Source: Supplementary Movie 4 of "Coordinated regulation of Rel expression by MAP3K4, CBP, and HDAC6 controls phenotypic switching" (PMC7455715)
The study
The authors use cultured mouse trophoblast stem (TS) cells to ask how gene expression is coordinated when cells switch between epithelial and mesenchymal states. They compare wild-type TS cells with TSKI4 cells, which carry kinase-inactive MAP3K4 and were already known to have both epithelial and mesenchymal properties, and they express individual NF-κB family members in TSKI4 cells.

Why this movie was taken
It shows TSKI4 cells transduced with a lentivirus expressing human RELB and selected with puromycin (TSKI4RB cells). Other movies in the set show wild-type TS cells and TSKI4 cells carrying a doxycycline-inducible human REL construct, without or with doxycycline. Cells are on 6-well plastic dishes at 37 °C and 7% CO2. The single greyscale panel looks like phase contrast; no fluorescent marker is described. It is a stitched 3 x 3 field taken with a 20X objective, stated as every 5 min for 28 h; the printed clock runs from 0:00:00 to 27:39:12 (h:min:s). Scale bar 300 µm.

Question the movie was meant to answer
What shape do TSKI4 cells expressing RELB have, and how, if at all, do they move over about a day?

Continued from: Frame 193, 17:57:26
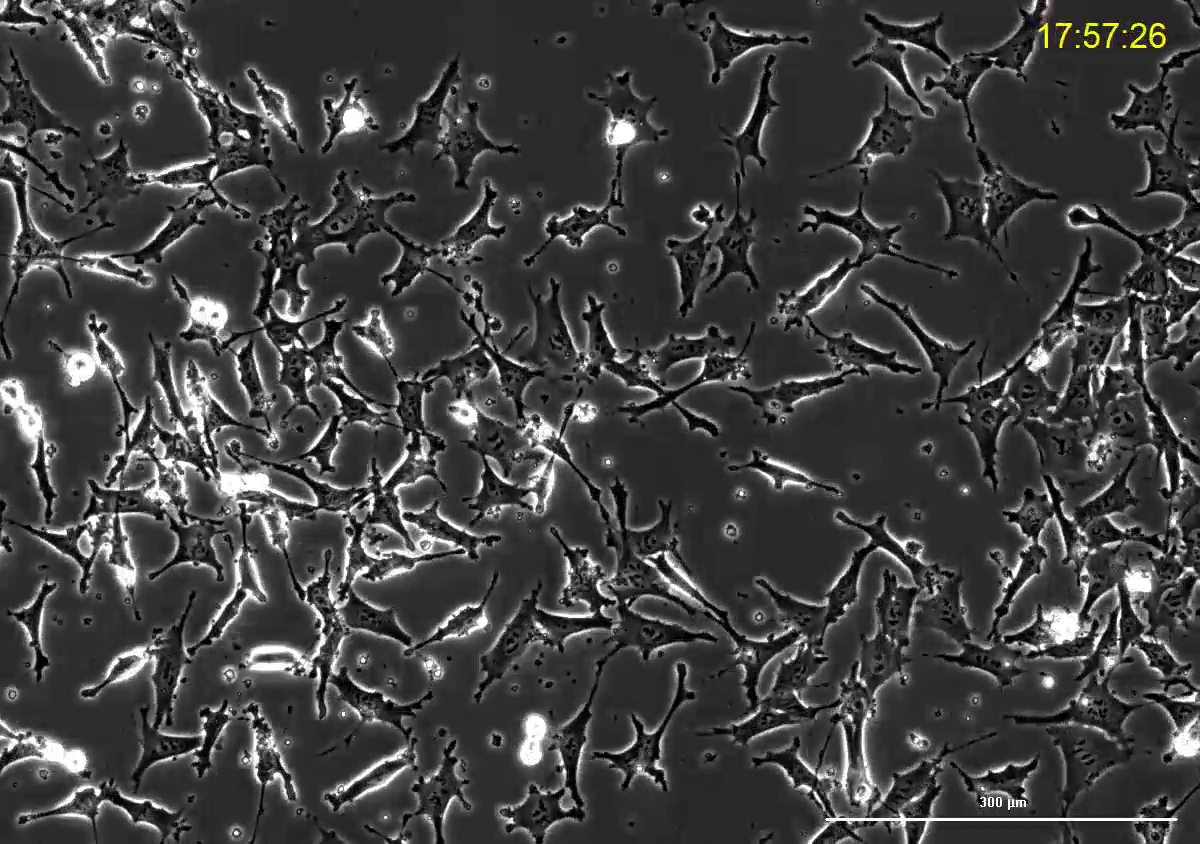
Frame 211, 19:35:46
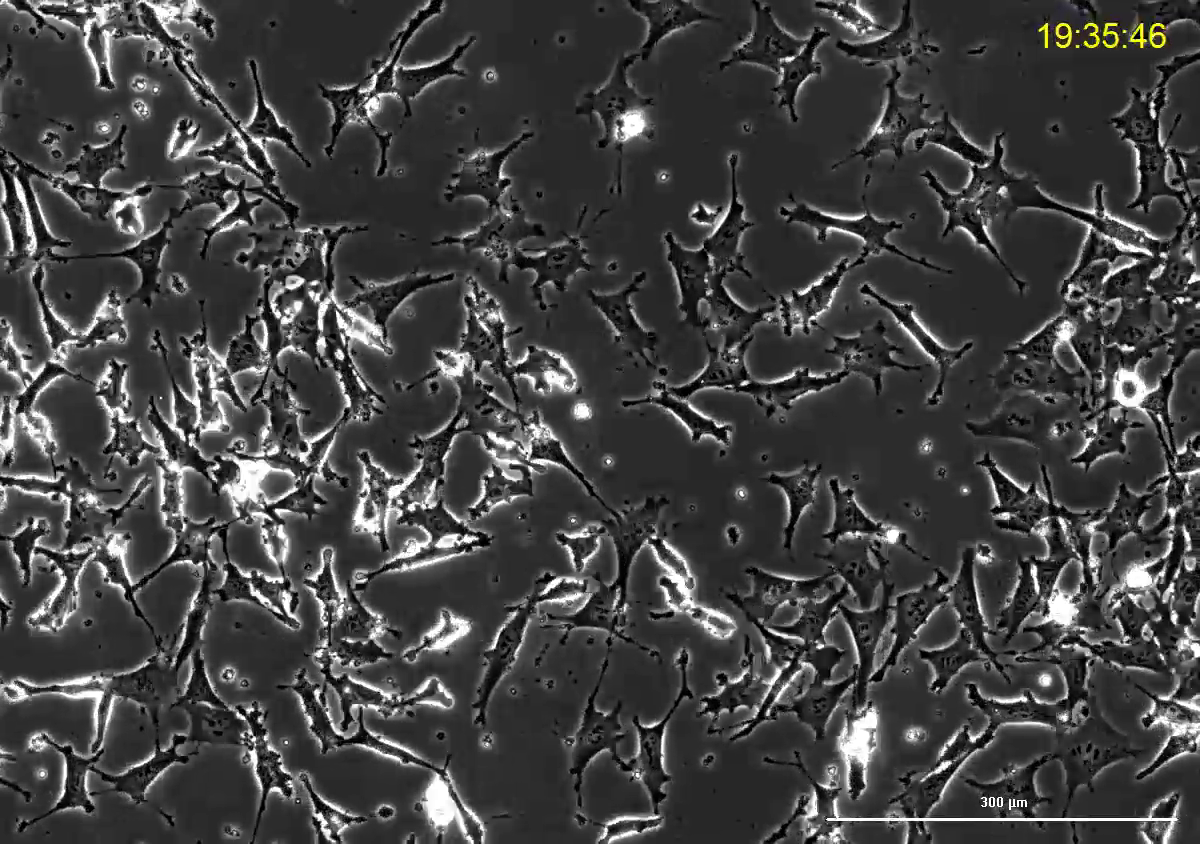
The RELB-expressing cells enter another run of divisions, and rounding is followed quickly by separation and re-spreading. At lower left, a contracted spindle is round by 18:14, a ruffled pair at 18:26 and is replaced by pointed cells by 18:43. A stellate cell below the centre rounds by 18:26, forms a pair by 19:00 and leaves spreading daughters by 19:35. Near the upper left, two bright-edged cells, probably sisters of a 19:00 doublet, end up about 80 µm apart, again suggesting that mitosis helps scatter these weakly attached cells.

Between divisions, shape changes can outpace travel: the isolated spindle in the bare patch becomes stellate almost in place, probably by rebuilding its adhesions. At upper right, a separate elongated cell joins a neighbouring pair tip to flank, yet no sheet forms.

At lower right, a spindle turns highly refractile by 18:26 and stays so without clear daughters, so it may be contracting, overlapping another cell or dying.

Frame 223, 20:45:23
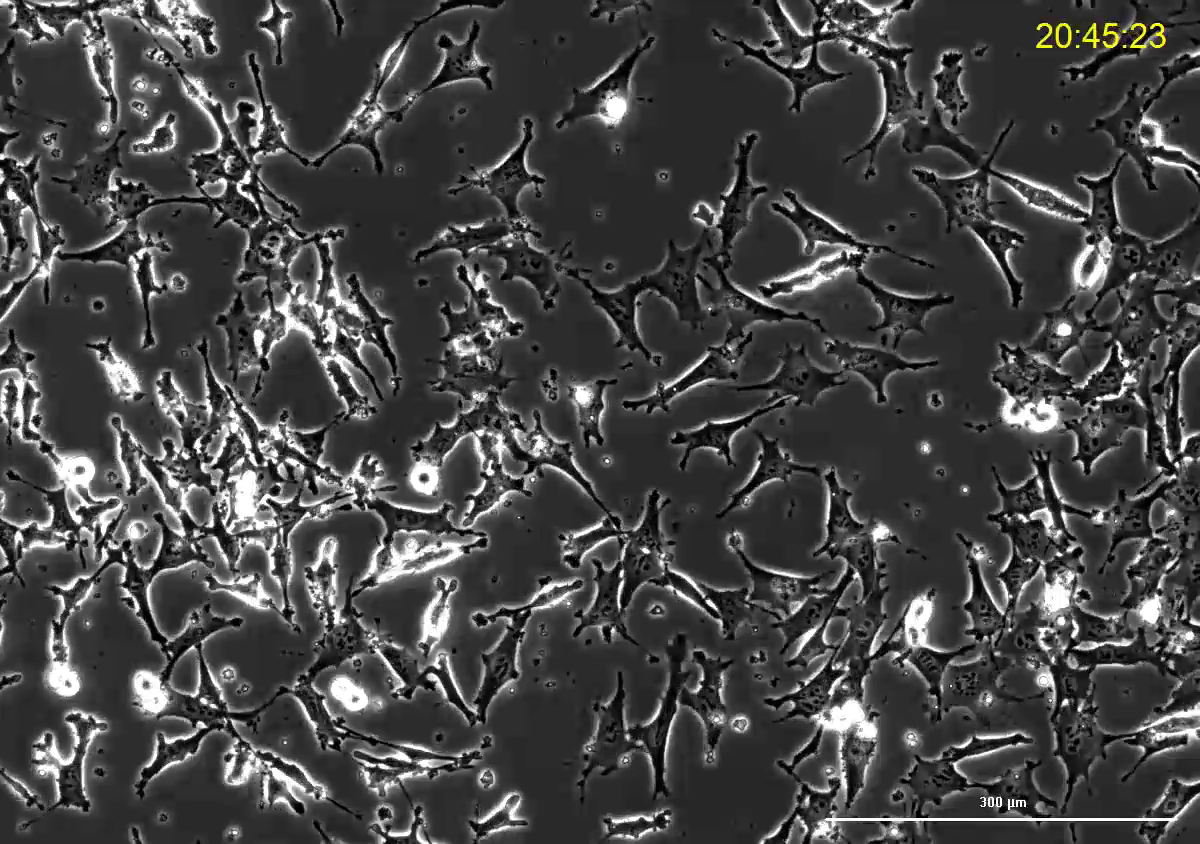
The RELB-expressing cells keep entering division in overlapping groups, with seven or eight round or paired by now. Because similar numbers were round near 16:00 and 17:40, this need not be a second generation of the busy spell near 11:00. Rounding is abrupt: a broad, flat cell beside the right-hand group is still spread at 20:22, is refractile by 20:33 and a doublet by 20:45, as expected if adhesions are released quickly when mitosis begins.

Sisters do not always scatter. Right of centre, a cell round by 19:58 is a ruffled pair by 20:22, yet its apparent daughters lengthen side by side by 20:45. At lower left, a long, refractile cell is a ball by 20:10 and moves about 50 µm toward a stellate neighbour by 20:28. That neighbour then rounds up itself, and by 20:33 a ball lies back beside another cell, about 40 µm away. If this is the same ball, it is swinging passively on its remaining tethers, not crawling; it and the rounded neighbour are doublets by 20:45.

At lower right, the persistent refractile material now sits above a spread cell, favouring overlap or attached dying material over whole-cell contraction. Cells outside mitosis remain spindle or stellate.

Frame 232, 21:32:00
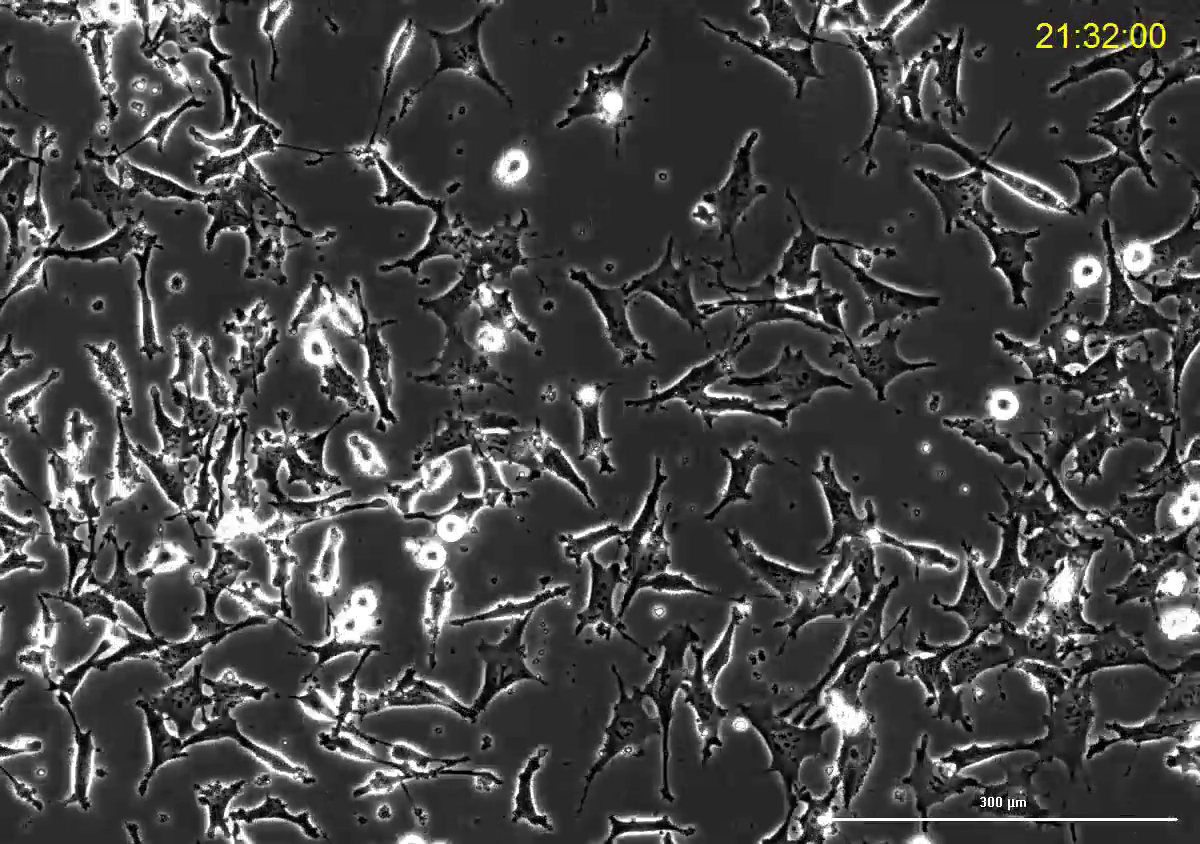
The RELB-expressing cells now have more cells in mitosis at once than at any earlier time, with about twelve round cells. The population is also much larger, so this wave partly reflects numbers, and no regular interval separates it from earlier peaks. Entry is quick: the stellate cell at upper centre is spread at 21:14, a refractile oval by 21:26 and a ball by 21:32, as expected when focal adhesions are dismantled and the cortex tightens.

In the left-centre area, long refractile spindles at 21:14 give way to two sets of adjacent balls by 21:26. Twelve minutes is too short for the divisions seen here, so neighbours, possibly sisters, are probably rounding together.

Exit is also rapid. The three lower-left doublets are ruffled by 20:57 and replaced by spindles within 20-30 minutes, while the right-hand doublet flattens into its group. One right-hand cell, round from 20:57, has not yet divided. Between divisions, the spindle and stellate shapes persist without a sheet.

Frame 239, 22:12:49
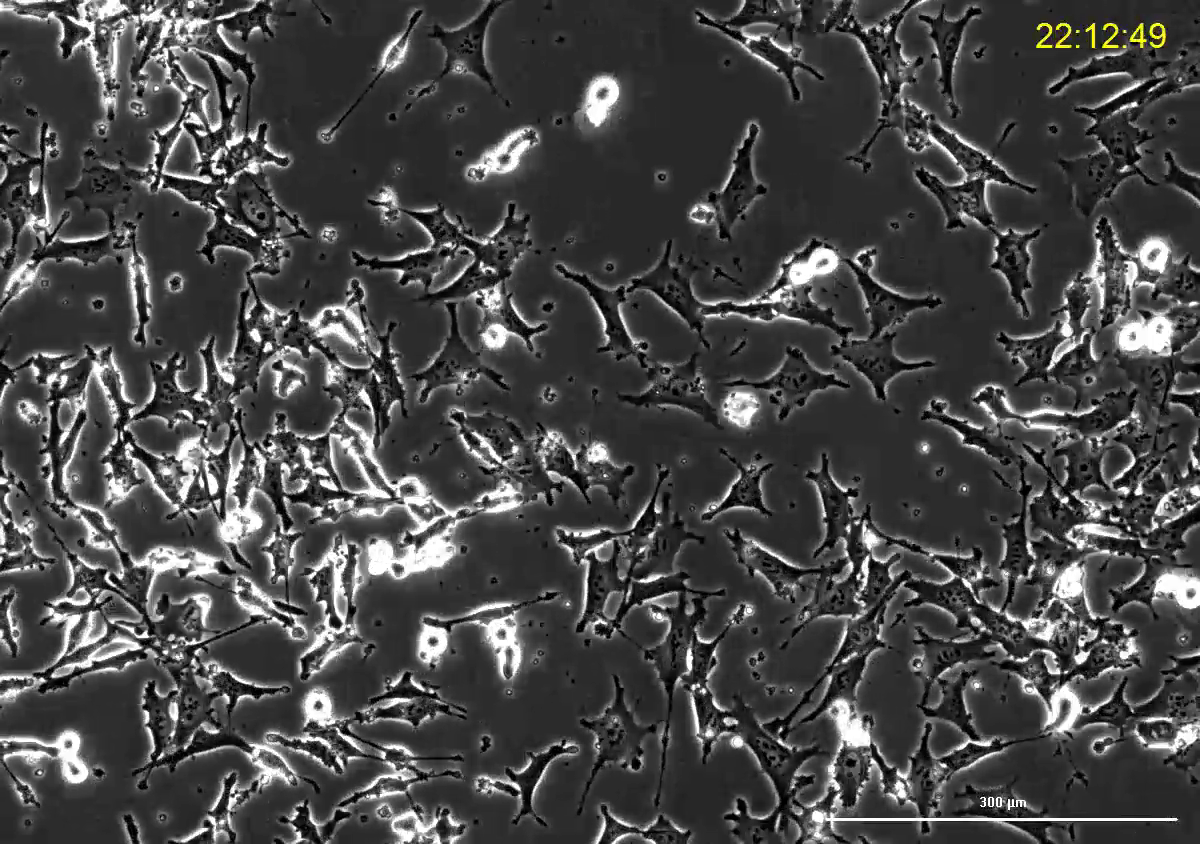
The RELB-expressing cells carry this wave through to division, while new cells keep rounding. At lower left, a spindle contracts by 21:37, is a ball by 21:43 and becomes a doublet by 22:12, so the round phase lasts about half an hour. The upper-centre cell that rounded at 21:26 is a doublet by 22:01 and a ruffled, elongated pair by 22:12. The three isolated balls on the right are all doublets by 21:43 and soon lengthen, so the slow one noted there was probably delayed, not arrested.

At upper centre, the cell carrying the bright body now rounds itself, with the body still attached. That supports cargo or adherent debris; the figure-eight outline need not mean division.

Rounded cells are also easily displaced: left of centre, one ball shifts about 40 µm in 17 minutes to lie beside another, probably pulled by its remaining tether. Adjacent balls therefore need not be sisters.

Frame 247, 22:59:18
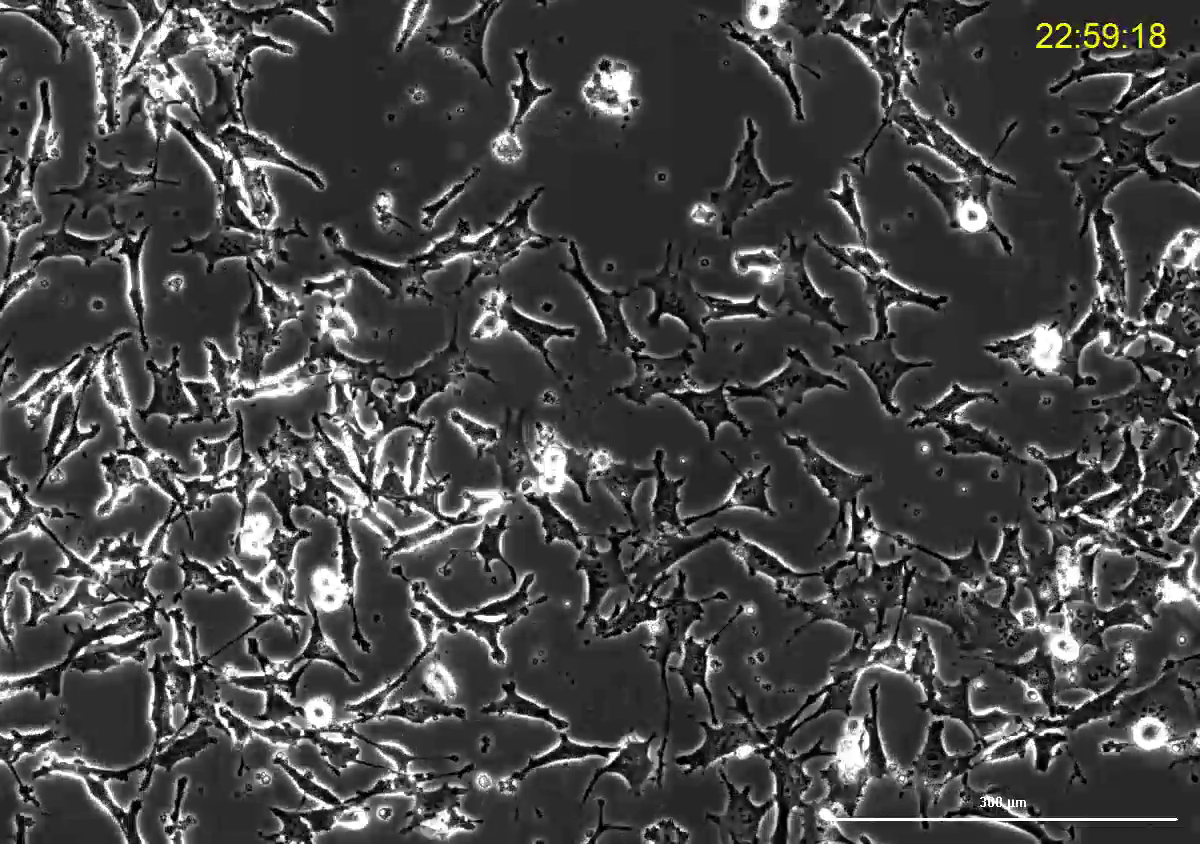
The RELB-expressing cells are, for the moment, mostly leaving mitosis: many rounded pairs have re-spread, although individual cells still enter division. Left of centre, the packed balls break apart by 22:30. One stays round until 22:36, sends out processes by 22:41 and is stellate by 22:53, probably as actin protrusion and new adhesions replace the rigid mitotic cortex. At upper centre, the ruffled pair separates into a stellate cell and a narrow spindle about 100 µm apart, another case of division scattering apparent sisters. A third, small, bright, blebbing body is left between them; it could be an extra daughter from an abnormal division or a fragment shed as the pair split.

Division timing still varies. Left of centre, a cell rounded by 22:30 is a doublet by 22:59, and one beside the right-hand group goes from round at 22:18 to a doublet by 22:41. Yet a lower-left ball remains undivided for the whole 47 minutes.

The upper-centre cell carrying the bright body becomes a ragged, blebbing mass, which could be late division or death. Re-spread cells still form no sheet.

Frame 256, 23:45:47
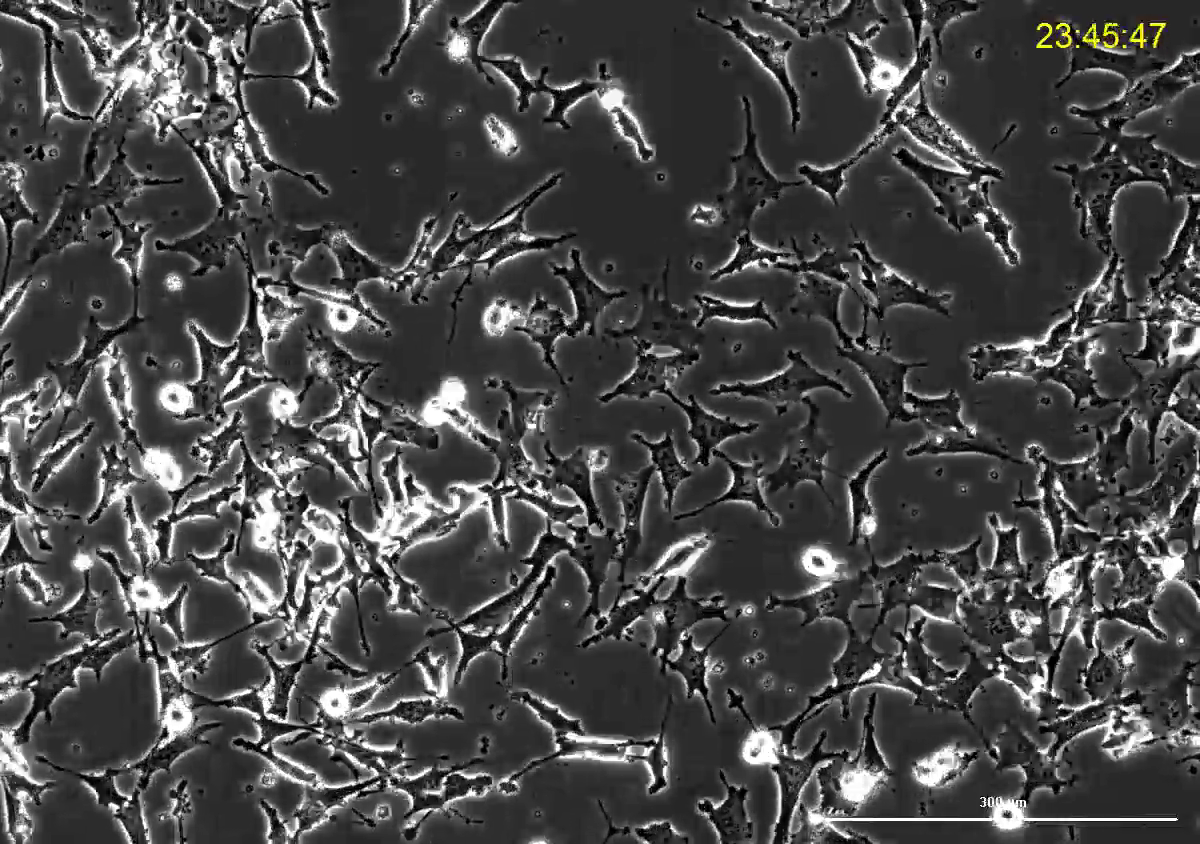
The RELB-expressing cells have begun another round of mitotic entry, with about a dozen round or paired cells now, so the lull was brief and division is spread across hours instead of falling into step. In the gap right of centre, a cell turns refractile by 23:22 and is a ball by 23:39; several left-hand cells round within the same half hour, including a second ball at lower left by 23:28.

Exit remains quick. At upper right, a round cell is a doublet by 23:16, ruffled by 23:28 and replaced by flattened, pointed cells by 23:45, presumably as cortical tension falls and adhesions re-form. The upper-centre blebbing mass re-spreads into a stellate cell and a narrow spindle still bearing the bright body, favouring late division over death and showing that the cargo was tolerated.

The first lower-left ball, round since about 21:43, is still undivided after two hours, far longer than most divisions here, so it may be arrested or dying. Daughters elsewhere regain mesenchymal shapes without forming a sheet.

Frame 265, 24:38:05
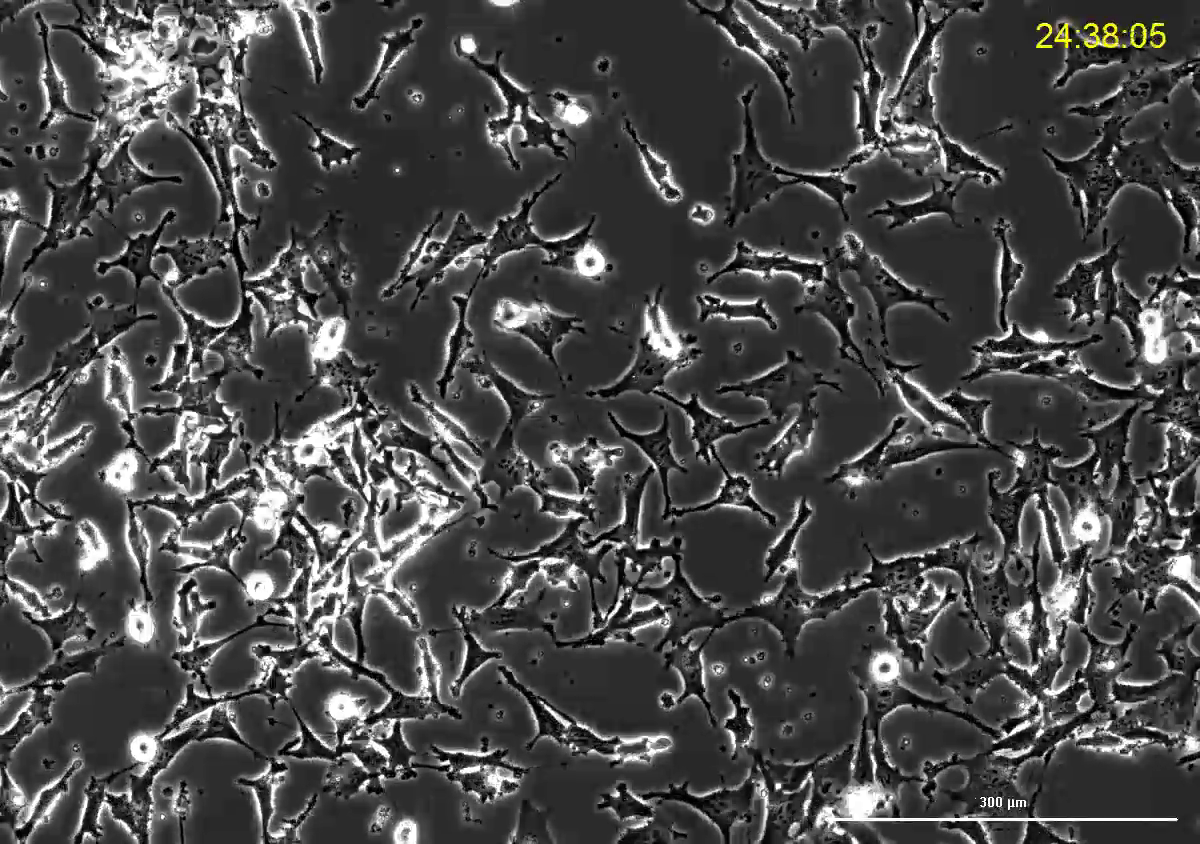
The RELB-expressing cells keep dividing, with finished cells re-spreading as others enter mitosis, so the wave is now a prolonged spell of overlapping divisions. At the centre, a cell still spread at 24:03 is a ball by 24:14 and two narrow, parallel daughters by 24:38. The ball right of centre becomes a doublet by 23:51, ruffled by 24:03, and a slender spindle lies in its place now. Left-hand doublets likewise give way to pointed cells within about 20 minutes, presumably through renewed actin protrusion and adhesion.

Two lower-left balls stay round throughout, one drifting roughly 35 µm. Weak attachment plus mitotic delay or early death could explain this; neither has clearly divided.

At upper centre, the spindle pulls free of the bright body, which now sits against the neighbouring stellate cell. This favours adherent dead material over the internal cargo I had allowed for. Contacts remain narrow and no sheet forms.

